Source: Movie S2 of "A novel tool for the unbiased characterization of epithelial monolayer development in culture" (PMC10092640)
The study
The authors grow MDCK (dog kidney epithelial) cells on collagen-coated slides and develop an image analysis tool, ALAn, that sorts the cell layers by three-dimensional architecture using nuclear positions and actin. Organized layers are classed as Immature (flat cells), Intermediate (domed cell tops) or Mature (flat-topped, regular cells). They then compare the properties of cells in each class.

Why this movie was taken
It is one of three live movies, one per organized class, used to compare in-plane cell behaviour. This layer was judged to appear Intermediate. Cells are untreated as far as stated and stained with CellMask, a dye marking cell membranes; contrast appears inverted, so membranes look dark. Single panel, viewed from above; confocal, 40× oil objective, Gaussian blur applied. Whether it is one plane or a projection is not stated. One frame every 10 min, 89 frames; no clock or scale bar in the frames. The dark blobs are not identified.

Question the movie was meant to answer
How much do cells in this layer move, and do they exchange neighbours over time?

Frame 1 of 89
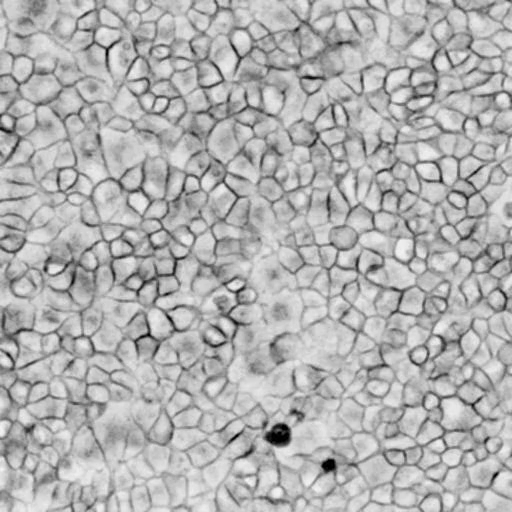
These MDCK cells, a kidney tubule line, have closed into a continuous epithelial sheet on collagen. In MDCK layers generally, E-cadherin junctions couple each cell's actomyosin cortex to its neighbours', while tight junctions seal the apical edge and integrins grip the collagen below. Neighbours change when a shared junction shrinks to a point and a new one grows between different cells, or when cells divide or leave. As cells pack in and grow taller, they usually have less room to crawl and jam; the movie asks how far a layer judged Intermediate, with domed cell tops, has gone that way.

At this moment the sheet is confluent and crowded but far from uniform. CellMask outlines polygonal cells meeting mostly in threes, with no open gap, yet small compact cells sit beside neighbours several times their area, so crowding is uneven. Some borders are crisp and others faint, probably because domed or unequal cell heights carry membranes through the optical section at different levels. A few small rounded profiles could be cells preparing to divide, cells being squeezed out, or just narrow tops. The two intensely stained bodies are perhaps dead or extruded cells, which take up membrane dye heavily. One frame cannot show motion; these outlines are the baseline for tracking neighbours.

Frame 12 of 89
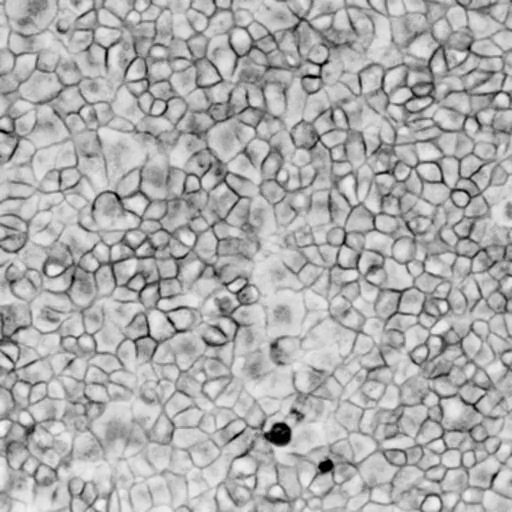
Over these 110 minutes cells divide within a sheet that barely travels. Right of the centre, the rounded cell present at the start elongates within 10 minutes and is two round daughters by frame 3 or 4, separated by a short, intense border, probably where the cleavage furrow folds membranes together. Near the top centre, a faint broad profile gives way between frames 9 and 11 to two smaller round ones with similarly intense borders beside them. In MDCK layers, mitotic cells round up, grow taller and deform their neighbours while keeping tight junctions [PMC4696517]; each division also hands nearby cells new contacts without any crawling.

Elsewhere landmark cells move by only a small fraction of a cell width and mostly keep the same neighbours, so adhesion and crowding appear to outweigh crawling forces. In the left half, one large cell gradually draws into a rounder profile with an increasingly strong upper border, while a wider outline persists beneath it. Its cortex is probably contracting as its top bulges, which could be slow mitotic rounding or early extrusion, though I see neither daughters nor an exit. The larger dark body stays put, while the smaller shifts slightly, consistent with debris resting on the sheet.

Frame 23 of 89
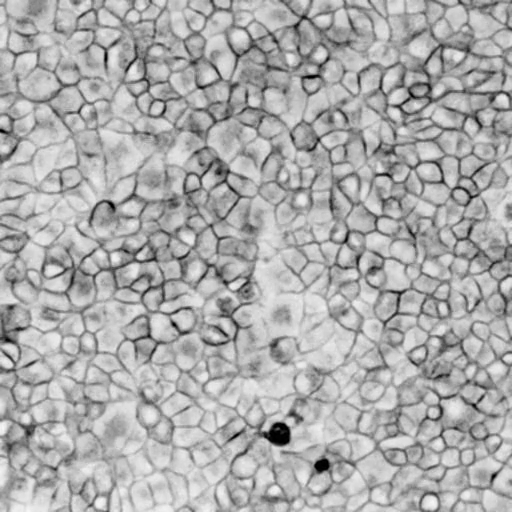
Three cells prepare to divide while the sheet around them stays close to jammed. In the right half, a pale cell has held a smooth, round outline for well over an hour and is stretched by frame 23, which suggests anaphase. Just below and beside the larger dark body, and lower in the left half beside a large pale cell, two more angular cells swell into pale circles, pressing into their neighbours. Near the top centre the intense borders fade as the two daughters settle against each other, so that intensity probably marked fresh cleavage.

The large contracting cell in the left half keeps narrowing slowly, its strongly stained border condensing into a short cap on one side while the wider outline beneath fades. More than three hours have passed without daughters, so sustained cortical contraction or a changing dome is likelier than mitosis. Just below it, several compact cells become flatter and narrower, whereas a pair of small cells farther down enlarges. Neighbours are probably trading area through uneven junctional tension, or shifting in height through the optical section. Most other cells still lie beside the same recognisable neighbours, and I cannot confirm an exchange between non-dividing cells.

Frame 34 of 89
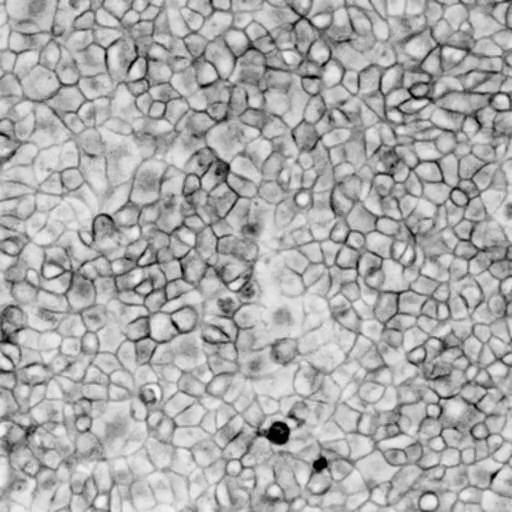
A burst of division now changes local contacts in an otherwise locked sheet. The stretched cell in the right half is two daughters by frame 24. Beside the larger dark body, the rounded cell turns triangular at frame 26 and becomes three small round cells meeting at one point by frame 27 to 28. That suggests a three-poled division, which is abnormal and would probably share chromosomes unevenly; in HeLa cells, confinement makes such divisions more frequent [PMC3382600]. Lower in the left half, the pale rounded cell splits between frames 30 and 31, and its daughters stay side by side.

The small cell touching that division gains a sharp ring around a pale rim, then a dense inner body. This could be a dying cell being squeezed out, one cell enclosed by another, or a vacuole; no gap opens around it. The capped cell's cap recedes steadily by roughly half a cell width toward the compact cells below while its body narrows, again without daughters, which further favours sustained contraction or a shifting dome over mitosis. Most cells away from these events keep their neighbours, so new contacts arise mainly where cells divide; I still cannot trace an exchange between non-dividing cells.

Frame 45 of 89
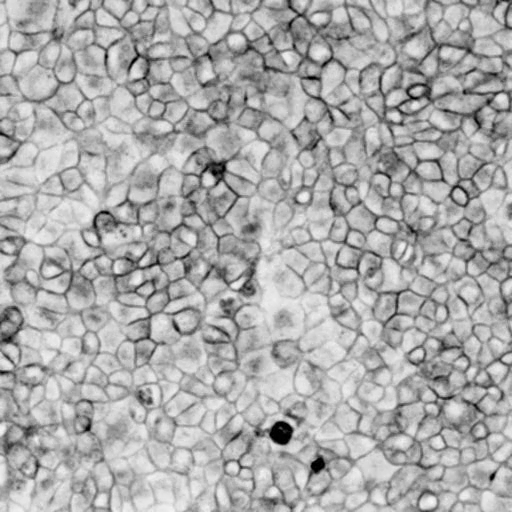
A cell at the edge of the compact cluster, above and left of the sheet's centre, now looks as if it is being squeezed out. Already densely stained, it darkens and condenses over these 110 minutes, most sharply in the last 10, while neighbouring borders come to converge on it like spokes. That fits extrusion, in which neighbours in other epithelia tighten an actomyosin ring and close ranks beneath. I do not see it leave, so local contraction or folded membrane remains possible. If it goes, its neighbours will gain new contacts without crawling.

Other cells change number or level. Above and right of the centre, a rounded cell splits between frames 39 and 41 into two stacked daughters. In the upper right, a small round cell tightens to a dark ring and within 10 minutes is only a stained wedge between its neighbours; whether it left, divided vertically or dropped from the optical section is unclear. The capped cell's retreat has stalled, and the pale cell beside it acquires a few persistent dark specks, perhaps dye-loaded vesicles or debris. Farther down, the ringed cell's inner body turns granular as the pale space beside it widens, which favours a dying or engulfed cell over a simple vacuole. Most other landmark cells hold position.

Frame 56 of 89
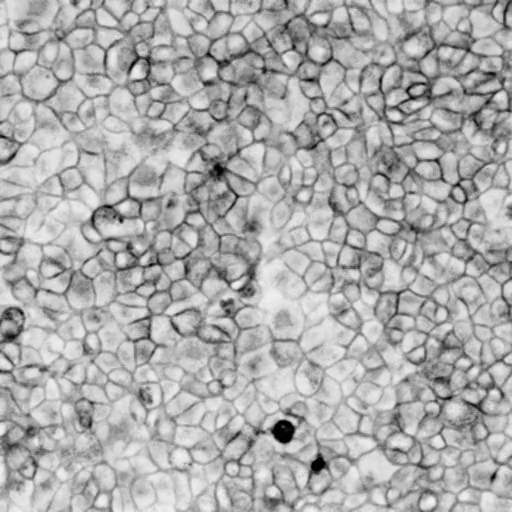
The neighbours of the condensing cell above and left of the sheet's centre are closing in on it. A small pale profile touching it shrinks and disappears within about 40 to 50 minutes, then the dense body tightens to a smaller, slightly fainter knot with several borders meeting there as a rosette. This strengthens the case for extrusion, probably by a contractile ring pulling neighbours inward, though a remnant persists and the pale profile may have been part of the same cell or moved out of the optical section.

Division continues elsewhere. Above and right of the centre, a round cell becomes three-lobed at frame 47 and three small round cells at frame 48, a second apparently three-poled division. Another cell, up and to the left of the larger dark body, divides into two by frame 55, and in the lower right a third is elongating at frame 56. The capped cell reverses its retreat: its rounded outline broadens, the border against the pale, speckled cell weakens, and the two profiles look nearly continuous. That argues against steady contraction toward exit and for a shifting dome or overlap in height; fusion is not established. Lower down, the ringed cell's inner body shrinks slightly. Away from these events most landmark cells stay put.

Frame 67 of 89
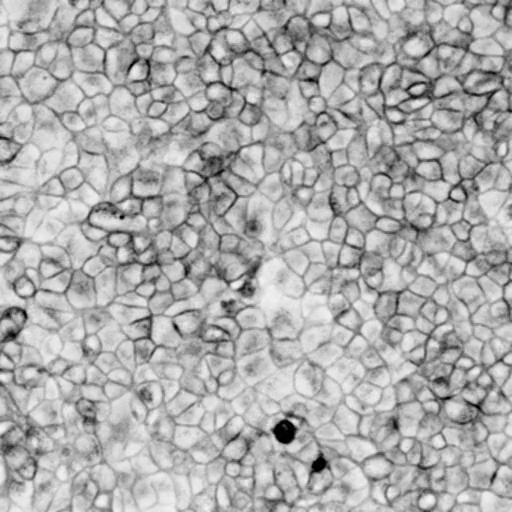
The condensed cell above and left of the sheet's centre stops tightening, and its rosette loosens. Over the first 40 to 50 minutes the dense knot spreads into a grainy patch, and by the end small outlined profiles occupy the spot, with borders no longer converging on one point. Neighbours may have made new contacts over a lost cell, or the contraction may simply have relaxed. I see no departing body, so my case for extrusion is weaker, and a completed neighbour exchange remains unproven.

The elongated cell in the lower right finishes dividing by frame 57 or 58, and close by a large angular pale cell draws into a smooth oval by about frame 66, probably entering mitosis. Near the top edge another cell elongates at frame 66 and is pinched in two at frame 67. Above the rosette, narrow cells give way around the middle of the interval to a rounded, strongly bordered profile beside a small round cell; rounding for division, doming or rearranged contacts could explain it.

The capped cell and its pale neighbour now share one elongated outline, with specks beneath the cap and almost no border between them. Its gradual persistence makes a brief focus change less likely, but overlap in height still competes with fusion. Most landmark cells elsewhere barely move.

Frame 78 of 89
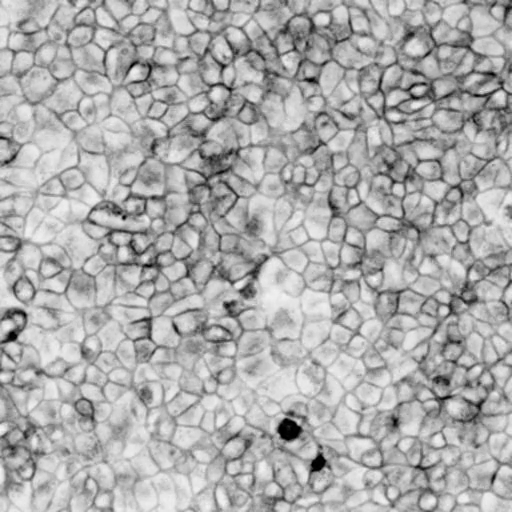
A fast local event begins in the right half: a cell among moderately sized neighbours probably starts to die or be squeezed out. It keeps an ordinary polygonal outline through frame 73, blurs at 74, is a ragged, densely stained body by 76 and a compact knot by 78, with borders converging on it and neighbouring cells drawn into its space. That collapse within about 50 minutes suits apoptosis or a contracting junctional ring better than the slow, reversible tightening seen earlier above and left of centre. It has not left the sheet, so extrusion is still unproven, and folded membrane could look similar.

Two cells divide meanwhile. Just above the capped cell, one splits between frames 69 and 71, leaving an intense new border. In the lower right, the large cell that had rounded up elongates at frame 73 and is two round daughters at frame 74, roughly 80 to 110 minutes after it began rounding. A smaller star-shaped convergence of borders nearby does not resolve over the whole 110 minutes, so such a vertex need not mean a cell is leaving. The capped cell and its pale neighbour keep their shared elongated outline. Most landmark cells hold their places, so remodelling comes mainly from division and loss rather than crawling.

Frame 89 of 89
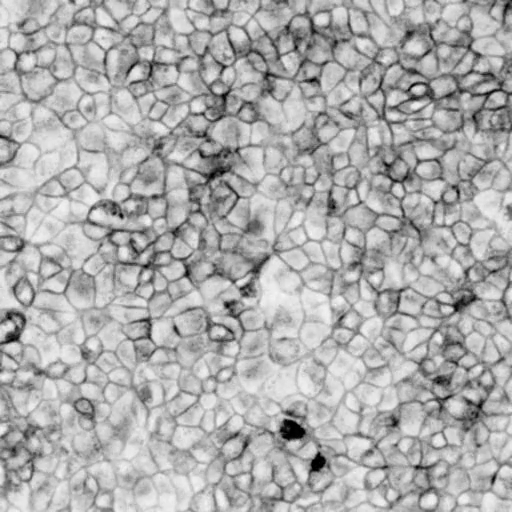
A cell divides just above the old rosette. Its rounded outline stretches into a tall, dark-sided oval by frame 80, pinches at a dense waist at frame 81, and by frame 82 has become a small round daughter on one side of a dense junction and a poorly outlined body on the other. That sequence and speed match the other divisions in this layer; only the second daughter is unclear, because it lies among heavily stained borders. The dense junction persists with borders radiating from it, so contacts there are rearranged without cells travelling.

The rosette itself darkens again, so its earlier loosening was not the end of the activity there. The knot in the right half broadens into a smear instead of shrinking away, leaving extrusion there unproven. The capped profile rounds up again while its pale partner dims, which modestly favours overlap in height over fusion.

After nearly 15 hours, many landmark cells, including tight small-cell clusters, still hold their places. Where the local pattern can still be matched to the start, cells have typically shifted by about a fifth of a cell width; elsewhere division, height changes and collapse have altered it too much to match. The layer is slow but not static, and I could confirm no complete exchange between non-dividing neighbours.

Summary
MDCK cells form a confluent sheet in which, in epithelia generally, E-cadherin junctions link contractile cortices and crowding limits crawling. Over 14 h 40 min this layer behaved like a slowly remodelling solid that kept dividing: cells travelled little, yet at least twelve rounded up, elongated and split in place, from the first 30 minutes to about 13 h 30 min. Several stayed round for roughly 90 minutes or more first. Two of these divisions gave three cells instead of two.

Other activity was local. A large cell in the left half drew into a capped profile by 3 h 40 min, retreated until about 5 h 30 min, then by 11 h shared one outline with its pale neighbour. Above and left of centre, a cell condensed by 7 h 20 min and borders converged on it by 9 h 10 min; this rosette loosened by 11 h and darkened again by the end. In the right half, a polygonal cell collapsed to a dense knot within about 50 minutes, around 12 h 30 min, then smeared. I confirmed no completed extrusion.

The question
Movement is clearly low. Patches of the sheet shift by about 5% of a cell width per 110 minutes, and by about a fifth of a cell width over the whole movie in the two-fifths of sampled areas that can still be matched; the rest had changed too much to follow. In the paper's companion movies, assuming the same scale, the Immature layer shifts three to four times as far in 110 minutes and the Mature layer about a third as far, so this layer does lie between them.

Neighbours do change, mostly because cells divide and their daughters make new contacts, and around the rosette and the collapsing cell. Automated outlines lose about 6 to 8% of contacts per five hours here against about 2% in the Mature movie, but those figures include divisions and tracing errors, and membranes passing through the imaged level mimic contact changes. I confirmed no clean swap between non-dividing cells, so the true exchange rate is not settled.

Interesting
1. Two cells divide into three (frames 26 to 28 beside the larger dark body; frames 46 to 48 above and right of centre). Extra spindle poles are the likely cause; in HeLa cells confinement raises the rate of such divisions [PMC3382600], and light or dye stress is another candidate. Confidence in three profiles is high, in the cause low. Test with live chromosome and centrosome markers, at lower light dose.

2. The rosette tightens slowly, loosens and darkens again (frames 45 to 89), whereas the right-half cell collapses within about 50 minutes. One could be pulsed contraction or a stalled extrusion, the other apoptosis. Confidence in the difference in speed is fairly high, in extrusion low. Test with live myosin and caspase reporters, then ROCK inhibition.

3. The capped cell and its pale neighbour lose their visible border, with specks persisting beneath the cap (frames 45 to 89). Overlap in height, engulfment or fusion could explain it. Confidence in the shared outline is high; I modestly favour overlap. Test with z-stacks of mixed cells carrying different cytoplasmic labels, plus a lysosome marker.

